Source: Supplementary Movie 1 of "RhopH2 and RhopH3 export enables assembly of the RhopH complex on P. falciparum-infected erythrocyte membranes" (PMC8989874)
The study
The authors tag proteins of the RhopH complex (Clag3, RhopH2, RhopH3), which infected red blood cells need for nutrient uptake, in the malaria parasite Plasmodium falciparum. They follow where each protein is during the parasite's blood-stage cycle inside human red blood cells and ask when and where the proteins come together.

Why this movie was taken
It is part of the basic description of RhopH2 in untreated parasites. The parasite's own RhopH2 gene is tagged with mNeonGreen (green, RhopH2 protein); DNA is stained with SiR-DNA (blue, nuclei). The red blood cell itself is not stained. One panel, live Airyscan super-resolution imaging at 37 °C, overnight, beginning with a late trophozoite (the growing stage inside the red cell). One frame every 15 min; the yellow clock shows hours:minutes, from 00:00 to 11:00. Scale bar 2 µm. Whether frames are single optical sections or projections is not stated for the movie.

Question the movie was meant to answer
Where in the parasite is RhopH2 found, and does its distribution or brightness change as the parasite develops?

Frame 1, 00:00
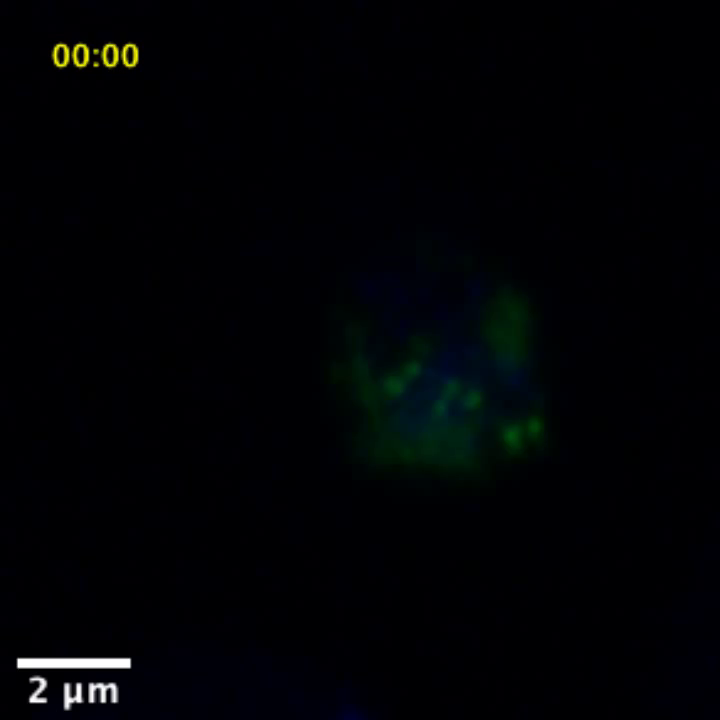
A single *Plasmodium falciparum* parasite, about 4 µm across, is growing inside an unstained red blood cell and has already begun making RhopH2. Late in the blood-stage cycle the parasite undergoes schizogony: its nuclei multiply in a shared cytoplasm before daughter merozoites are cut out. Earlier work shows that RhopH2 is transcribed around the onset of schizogony and peaks in schizonts (PMC5365316), and that the RhopH proteins are packed into rhoptries (PMC7840181), the paired secretory organelles at each merozoite's apical end. Rhoptry proteins reach them through the ER and Golgi (PMC2648313). After invasion, the complex ends up in the host membrane, where it supports nutrient uptake. The movie asks when RhopH2 accumulates and where it goes as the parasite matures.

At this point RhopH2-mNeonGreen is scarce but already sits in two kinds of place. A diffuse pool, patchy around the periphery and broadest at one side, is probably newly made protein in the ER. About half a dozen compact puncta, several in twos, lie beside weak DNA signal and are probably nascent rhoptries forming near the nuclei, although Golgi or transport intermediates could look the same without a second marker. The DNA is too faint and diffuse to count nuclei, so the parasite could be a late trophozoite or just entering schizogony. No RhopH2 is detectable out in the host cell, but the display is set for bright stores, so a thin layer left in the host membrane from the previous cycle could be missed.

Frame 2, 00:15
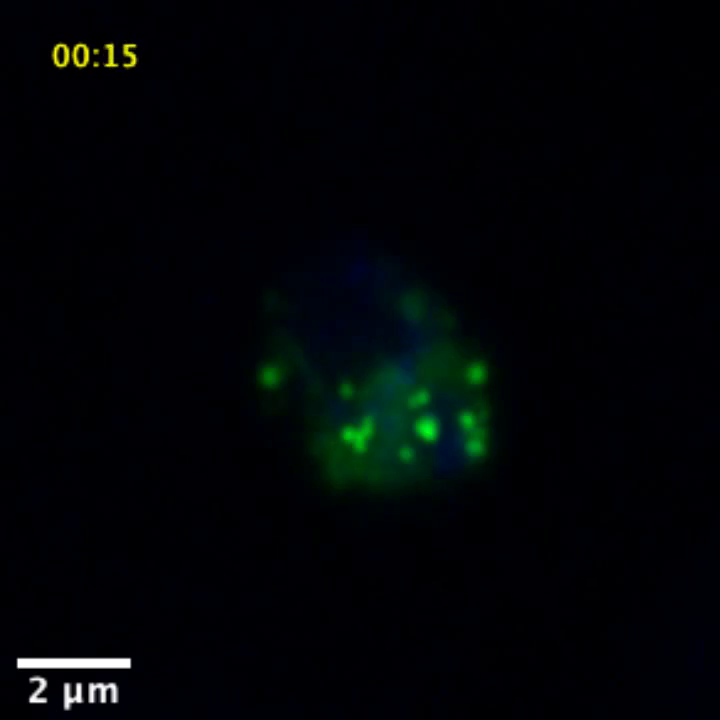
The parasite now shows more RhopH2 in compact stores: about ten puncta or clusters, against half a dozen before, and clearly brighter. The diffuse, probably ER, pool between them has brightened too, and so has the DNA signal, roughly twofold. DNA would not double in 15 minutes, so much of the gain probably comes from the parasite moving better into focus. New RhopH2 leaving the ER for growing rhoptries may add to it, but this single step cannot show how much.

Several puncta border patches of DNA signal, and one nucleus-like patch has a large punctum on one side and a pair on the other. That would suit rhoptries built beside individual nuclei, as known from other work on schizogony (PMC10727503). The three-lobed cluster could be neighbouring organelles or one not yet resolved into separate parts.

The puncta cannot be matched one to one, so the higher count could also reflect rotation. Nuclei still cannot be counted, and RhopH2 remains confined to the parasite as far as can be seen.

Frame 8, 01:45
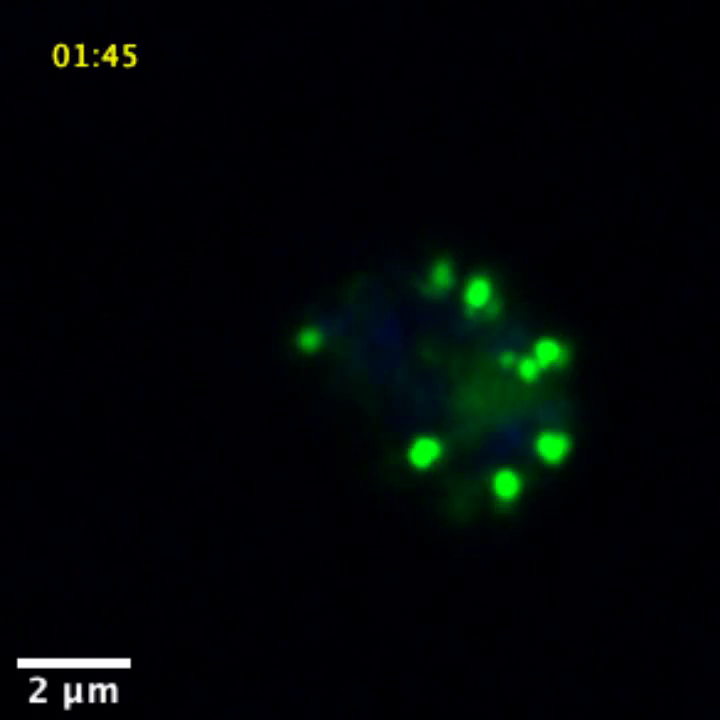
The parasite is now concentrating RhopH2 into large, bright stores and placing them at its periphery. At 00:15 the puncta were small and many lay in the interior. They brightened over the next hour, and from about 01:15 most sat near the edge, where several are now about 0.5 µm across, some still paired. This strengthens the case for growing rhoptries, because Golgi or transport intermediates would be less likely to keep enlarging. In other work, rhoptries form beside the structure that anchors each nucleus to the parasite plasma membrane (PMC10727503), and some puncta here flank faint DNA patches.

The diffuse pool has stayed about as strong overall since 00:15, lying as a broad patch between the stores, while the signal in stores has more than doubled. Steady synthesis passing through the ER into rhoptries would do this, with supply roughly matching export. Puncta could be growing by cargo delivery, by fusion, or both.

The number of puncta in view swung between about four and a dozen as the parasite turned or shifted in focus, so the earlier rise in count should not be read as new organelles. RhopH2 remains inside the parasite.

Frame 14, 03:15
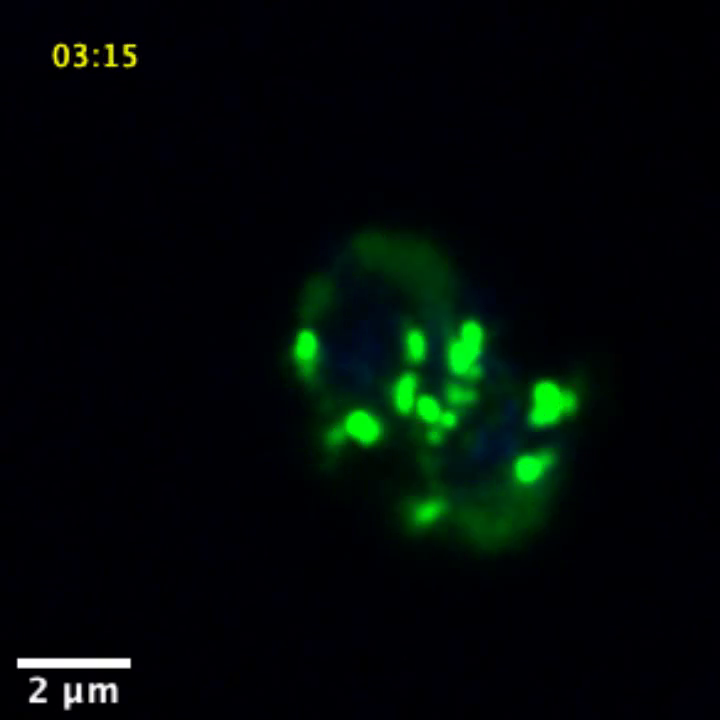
The parasite is stepping up RhopH2 production while still packing it into stores. The diffuse pool has grown by more than a third since 01:45: from about 02:00 it built up at one end, and by 03:00 it also curved around the other, bordering dark areas with faint DNA signal. ER surrounds nuclei in this way, so RhopH2 synthesis is probably now outpacing export. Leakage into the vacuole around the parasite cannot be excluded without a membrane marker.

The stores have also become more numerous in view and more complex, and their summed signal has nearly doubled. Single round puncta give way to elongated, paired and lobed clusters, which could be growing rhoptries, new ones beside dividing nuclei, or overlapping neighbours. Many lie in the interior between DNA patches, so the peripheral placement I described did not hold.

The parasite's RhopH2-marked outline lengthens by about 1 µm, consistent with growth, though turning contributes. Nuclei remain uncountable, and no separate merozoites are visible.

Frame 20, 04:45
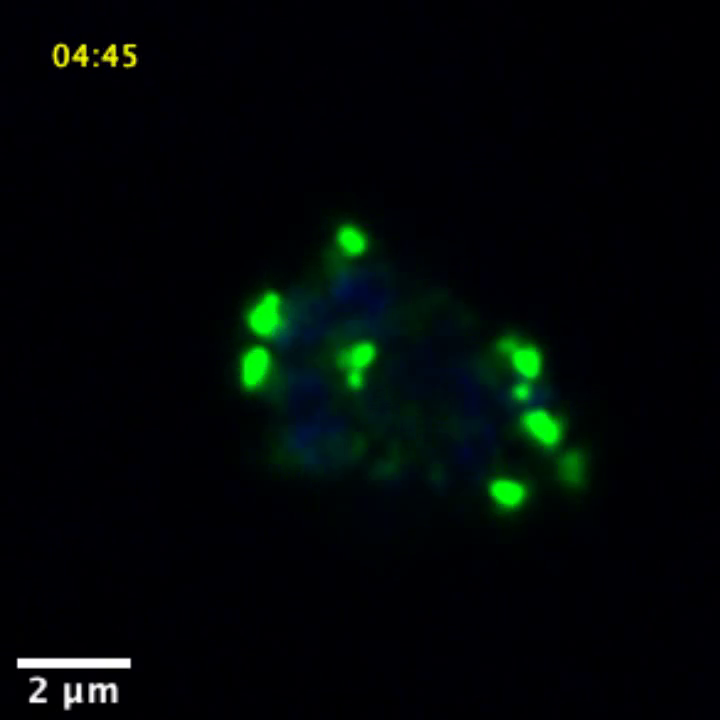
The parasite is now emptying its diffuse RhopH2 pool and sorting the stores into well-spaced units. The pool peaked around 03:30 to 03:45, when its brightest part covered about 4 µm², then shrank and faded to faint mottling at 04:45. The stores kept most of their signal, so bleaching alone would not explain a loss confined to the pool. Synthesis has probably slowed while export into rhoptries continues, so the excess of production over export I inferred at 03:15 was short-lived. Focus could contribute, and the very bright stores are partly saturated, so their gain cannot be measured.

From 04:00 the crowded, lobed clusters gave way to about eight to ten separate stores, mostly around 0.5 µm across. Most now lie at the periphery, several with DNA patches just inside them. This suits rhoptries, or unresolved pairs, assigned to individual nuclei near the parasite membrane, as known from other work (PMC10727503). One lobed store remains inside, perhaps belonging to a nucleus facing the viewer.

No separate merozoites are visible, and RhopH2 is still undetectable in the host cell.

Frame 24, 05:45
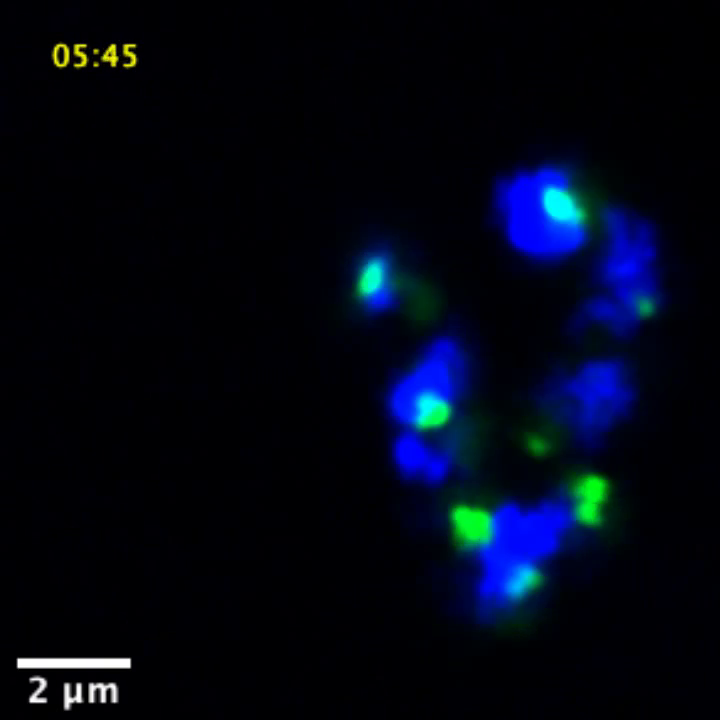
The parasite has abruptly lost its compact organisation, probably because its enclosing membranes opened at or near egress. Until 05:30 it stayed intact and became rounder, with eight to ten RhopH2 stores mostly around its edge and DNA patches just inside, while SiR-DNA had roughly doubled over the last hour. No separate merozoites had become visible. By 05:45 it has opened into a loose ring of DNA bodies, about 8 µm long, and SiR-DNA is at least sixfold brighter.

DNA replication could not raise the signal so much in 15 minutes. The dye more likely gained better access through ruptured membranes, so the earlier faintness probably reflected poor staining rather than little DNA. Egress takes only minutes in other work, so it could fall between frames, but membrane failure in a dying parasite would look similar. In a RhopH3-tagged parasite filmed for the same study, a ring of distinct DNA bodies was plain for hours before opening; its absence here leaves premature rupture equally possible.

Several DNA bodies carry a RhopH2 store at one side or overlapping it, fitting merozoites with loaded rhoptries. Others have little or none, and the larger bodies, up to about 2 µm, may be clumped nuclei. Somewhat fewer bright stores are visible, but dispersal out of focus or rhoptry discharge could explain that.

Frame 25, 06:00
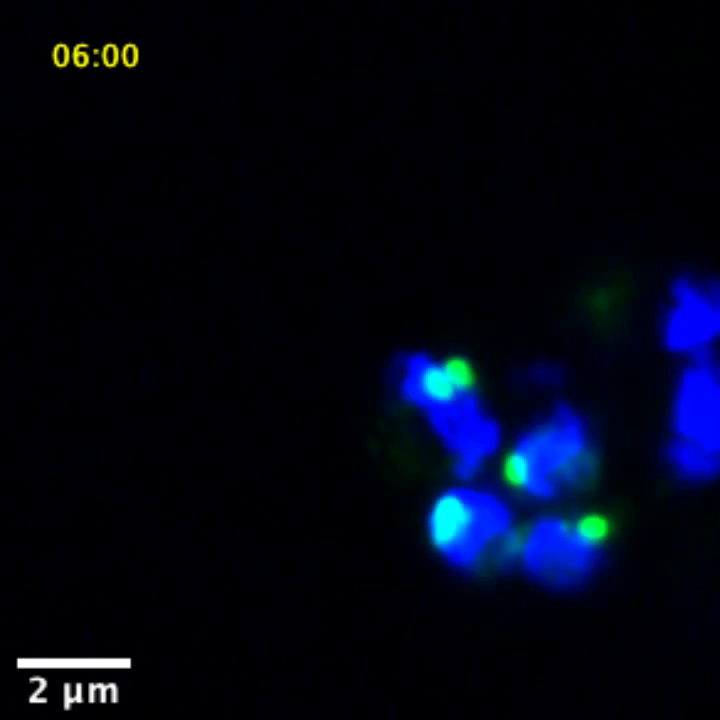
The parasite has come further apart into separate DNA bodies, so its contents are no longer held in one intact schizont. Egress would do this, but so would the break-up of a parasite that ruptured before its merozoites were finished. The ring has broken up within 15 minutes: four or so bodies remain clustered, while others lie across a gap of over 1 µm, cut off by the field edge. These cannot be matched to individual bodies at 05:45.

Each clustered body carries RhopH2 at one side, once as two touching stores of about 0.5 µm, as expected of merozoites with paired apical rhoptries. The stores now point in various directions rather than outward from a shared centre, so the merozoites have probably lost their schizont arrangement. Their brightness argues against complete rhoptry discharge. The distant bodies show no RhopH2, perhaps because their stores are out of focus or lost.

The bodies are 1.4 µm or more across, large for single merozoite nuclei, so saturation or clumping is likely. In other work merozoites scatter from the ruptured cell within minutes (PMC5500368); this lingering cluster may therefore be stuck or non-viable. No invasion is visible.

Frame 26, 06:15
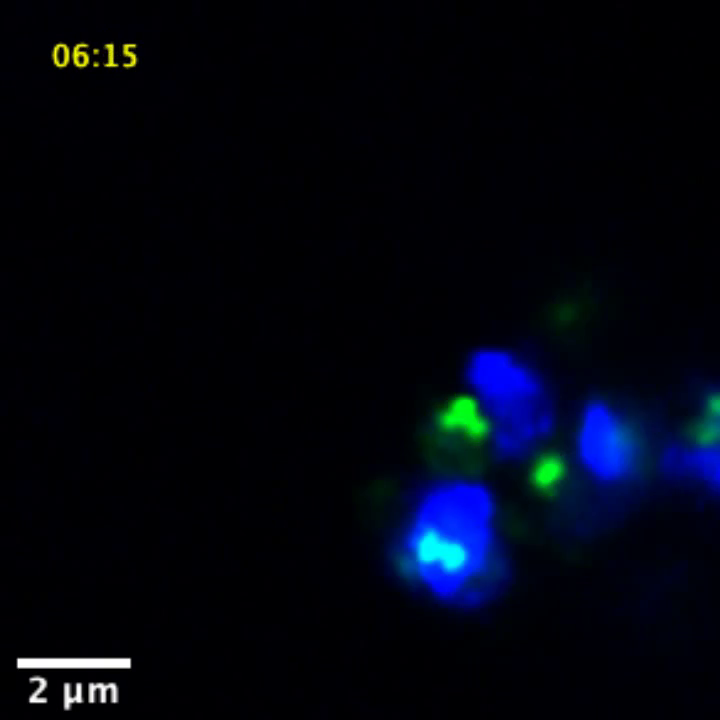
The merozoites or parasite remnants are still shifting and turning in a loose cluster rather than dispersing, and they keep most of their RhopH2 packed in stores. Half an hour after the parasite opened, this persistence strengthens the idea that they are stuck or non-viable. Individual bodies cannot be matched to those at 06:00.

The one-store-per-body arrangement I described no longer holds. A two-lobed store overlies the largest DNA body, about 2 µm long and probably several clumped nuclei, but a three-lobed store lies just outside a neighbouring body, and another sits apart from any bright DNA. These could be rhoptries of merozoites whose nuclei are out of focus or poorly stained, or rhoptries freed from broken cells. A faint RhopH2 haze, about 1 µm across, beside the three-lobed store favours an out-of-focus merozoite there, though leaked protein is possible.

RhopH2 now appears beside DNA at the field edge, so the lack of it there at 06:00 was probably a matter of focus. No invasion is visible.

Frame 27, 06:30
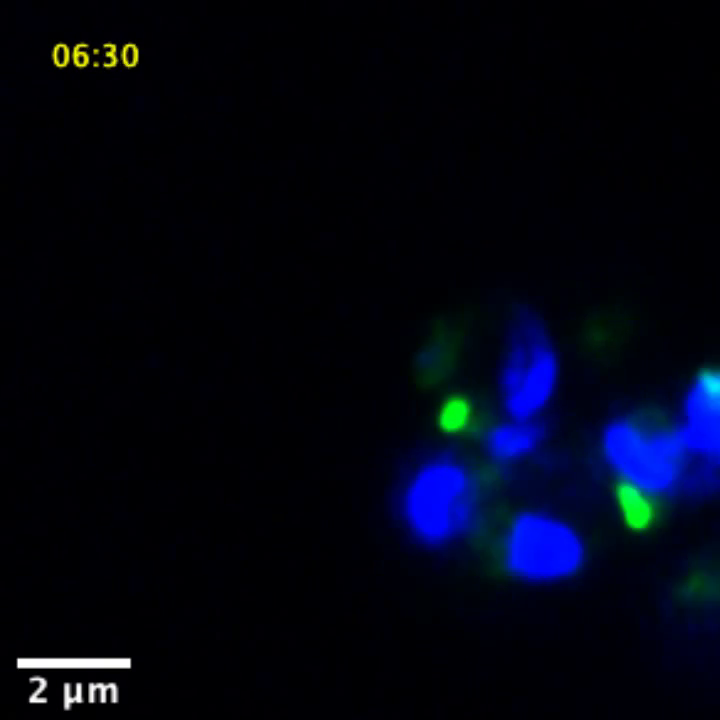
The merozoites or parasite remnants are still rearranging without leaving, while their DNA takes less regular forms and fewer RhopH2 stores stay in view. The 2 µm DNA body has given way to two bodies, each just over 1 µm, in the same area. This supports clumped nuclei that have come apart, although turning could do the same. Neither carries a bright store, only faint RhopH2 haze between them.

RhopH2 is still tightly packed where it is visible: a smooth store of about 0.5 µm without bright DNA, an elongated one against a notched DNA body, and one over DNA at the field edge. The lobed stores may have turned end-on or left focus. Rhoptry pairs fuse around invasion in other work, but two frames of unmatched stores cannot show that here, and discharge is equally unproven.

Stretched and notched DNA is unlike the compact nuclei expected of healthy merozoites, so degeneration seems more likely, though overlapping nuclei could look similar. No invasion is visible.

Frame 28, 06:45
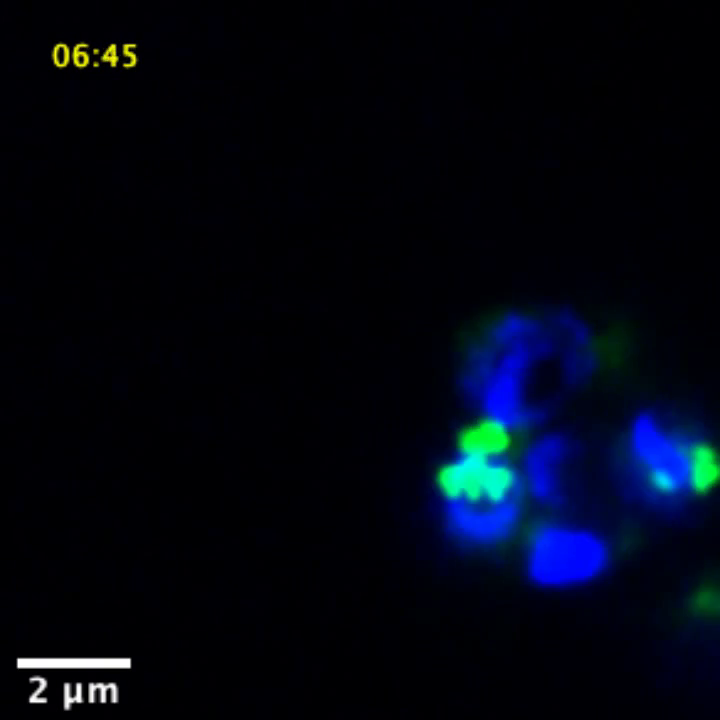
The merozoites or parasite remnants still hold large amounts of RhopH2 in compact stores an hour after the parasite opened, so the drop in visible stores at 06:30 was probably due to focus or turning rather than discharge. A many-lobed RhopH2 cluster about 1.3 µm wide now overlaps one DNA body, with another lobed store touching it, and two stores accompany the DNA near the field edge. Four or more lobes at one DNA body exceed a single merozoite's rhoptry pair. Several merozoites are probably stacked or stuck together there, or rhoptries have collected in a poorly divided remnant; movement during scanning could exaggerate the lobes. The overlap does not put RhopH2 inside the nucleus.

Nearby DNA signal has become a dim, uneven ring about 2 µm across around a dark centre. A ring-stage parasite has a compact nucleus, so this is not evidence of invasion; decaying or overlapping nuclei are likelier. One solid DNA body persists almost in place, consistent with a stuck cluster.

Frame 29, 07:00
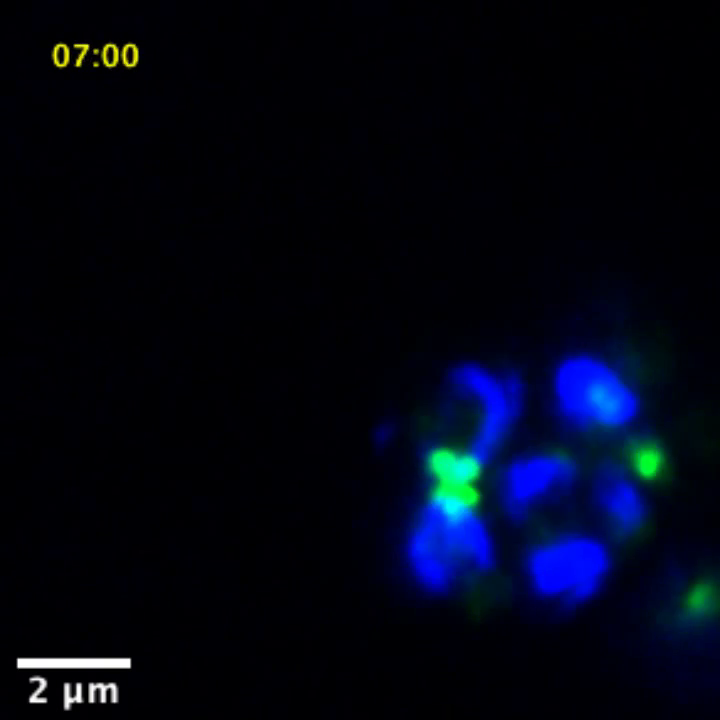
The merozoites or parasite remnants remain trapped together, with RhopH2 still tightly stored 75 minutes after the parasite opened. About six DNA bodies now lie within a group 4 to 4.5 µm across, no wider than the earlier schizont. The solid body and the large RhopH2 cluster beside it have barely moved. Something probably holds the group together, such as leftover vacuole or host membrane, or adhesion to the dish. In other work, parasites that rupture too early leave merozoites held in residual membranes, though usually only for minutes (PMC5500368). Complete egress therefore remains uncertain.

The RhopH2 cluster now shows about four lobes over roughly 1 µm, lying between a curved DNA strand and a larger, mottled DNA body. Two rhoptry pairs from neighbouring merozoites would explain this better than many rhoptries around one nucleus, though a poorly divided remnant remains possible.

The dim DNA ring of 06:45 is gone, with the curved strand in about the same area, so it was probably a transient view of irregular or overlapping nuclei. Several bodies show little or no RhopH2, but this does not demonstrate discharge, because stores keep moving in and out of focus.

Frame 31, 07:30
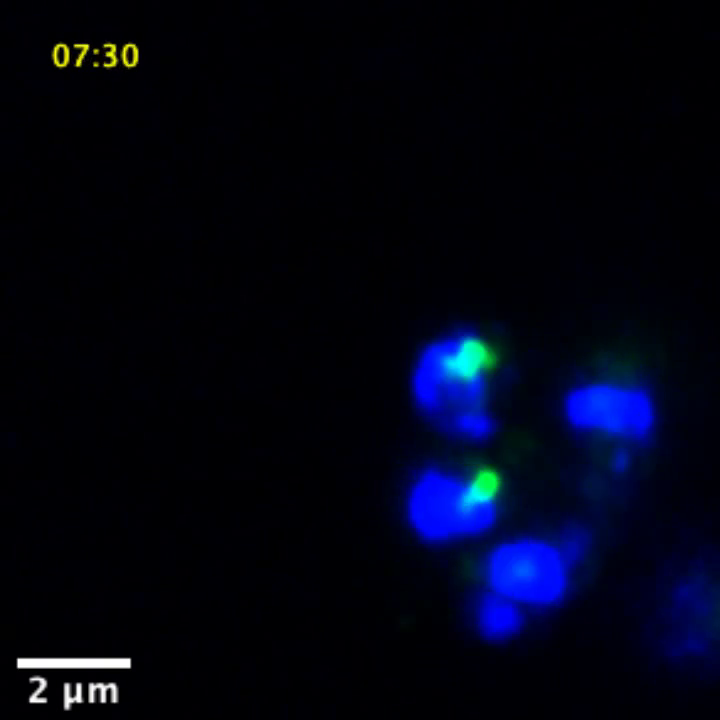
The merozoites or parasite remnants are still held together 105 minutes after the parasite opened, but they have rearranged around an open centre and separated into clearer units. By 07:15 the DNA bodies formed a ring about 4.5 µm across, and by 07:30 it had loosened into an arc just over 5 µm long. Unlabelled material, such as the residual body with its hemozoin, could occupy the centre, though this is a guess.

The four-lobed RhopH2 cluster is gone. At 07:15 RhopH2 lay in four stores spread around the ring, and by 07:30 two neighbouring DNA bodies carry one elongated or lobed store each. This favours rhoptries of separate merozoites that had overlapped, although the stores cannot be matched.

One store sits on the side facing the centre, the other on its body's far side, so the outward arrangement of the schizont is lost and the merozoites have probably turned within whatever holds them. A DNA body across the centre that bore a bright store at 07:15 now shows none, and a store seen apart from strong DNA has also gone, while another body shows faint RhopH2 over its middle. Focus explains such losses at least as well as discharge. No invasion is visible.

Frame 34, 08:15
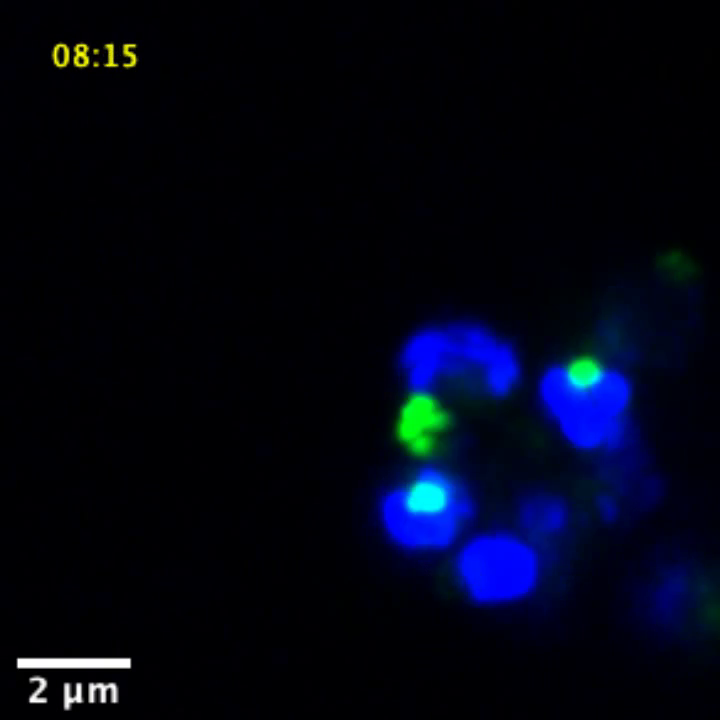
The merozoites or parasite remnants are still held together and turning in place, two and a half hours after the parasite opened, with RhopH2 still tightly stored. Their DNA bodies again enclose an open centre, in a group 4.5 to 5 µm across. The body across the centre from the others, without a bright store at 07:30, has a bright one at its edge by 08:00 and a round 0.5 µm one in a notch at 08:15. On the opposite side, a body that bore a store at 07:30 shows it split in two, then nearly gone, then bright again. Such reversals within 15 minutes fit rhoptries turning through focus better than discharge followed by new synthesis.

One DNA body passes from a dim ring to an arc, with a many-lobed RhopH2 cluster about 1 µm across now just outside it. I called the 06:45 ring a transient view, but its return in this part of the group suggests a persistent hollow structure, perhaps a swollen, degenerating nucleus or DNA pressed around unlabelled residual material. At 08:00 the body next to it also showed a dark centre, so hollowness may not belong to one body alone. The cluster could be overlapping rhoptries, or rhoptries freed from a broken cell. No invasion is visible.

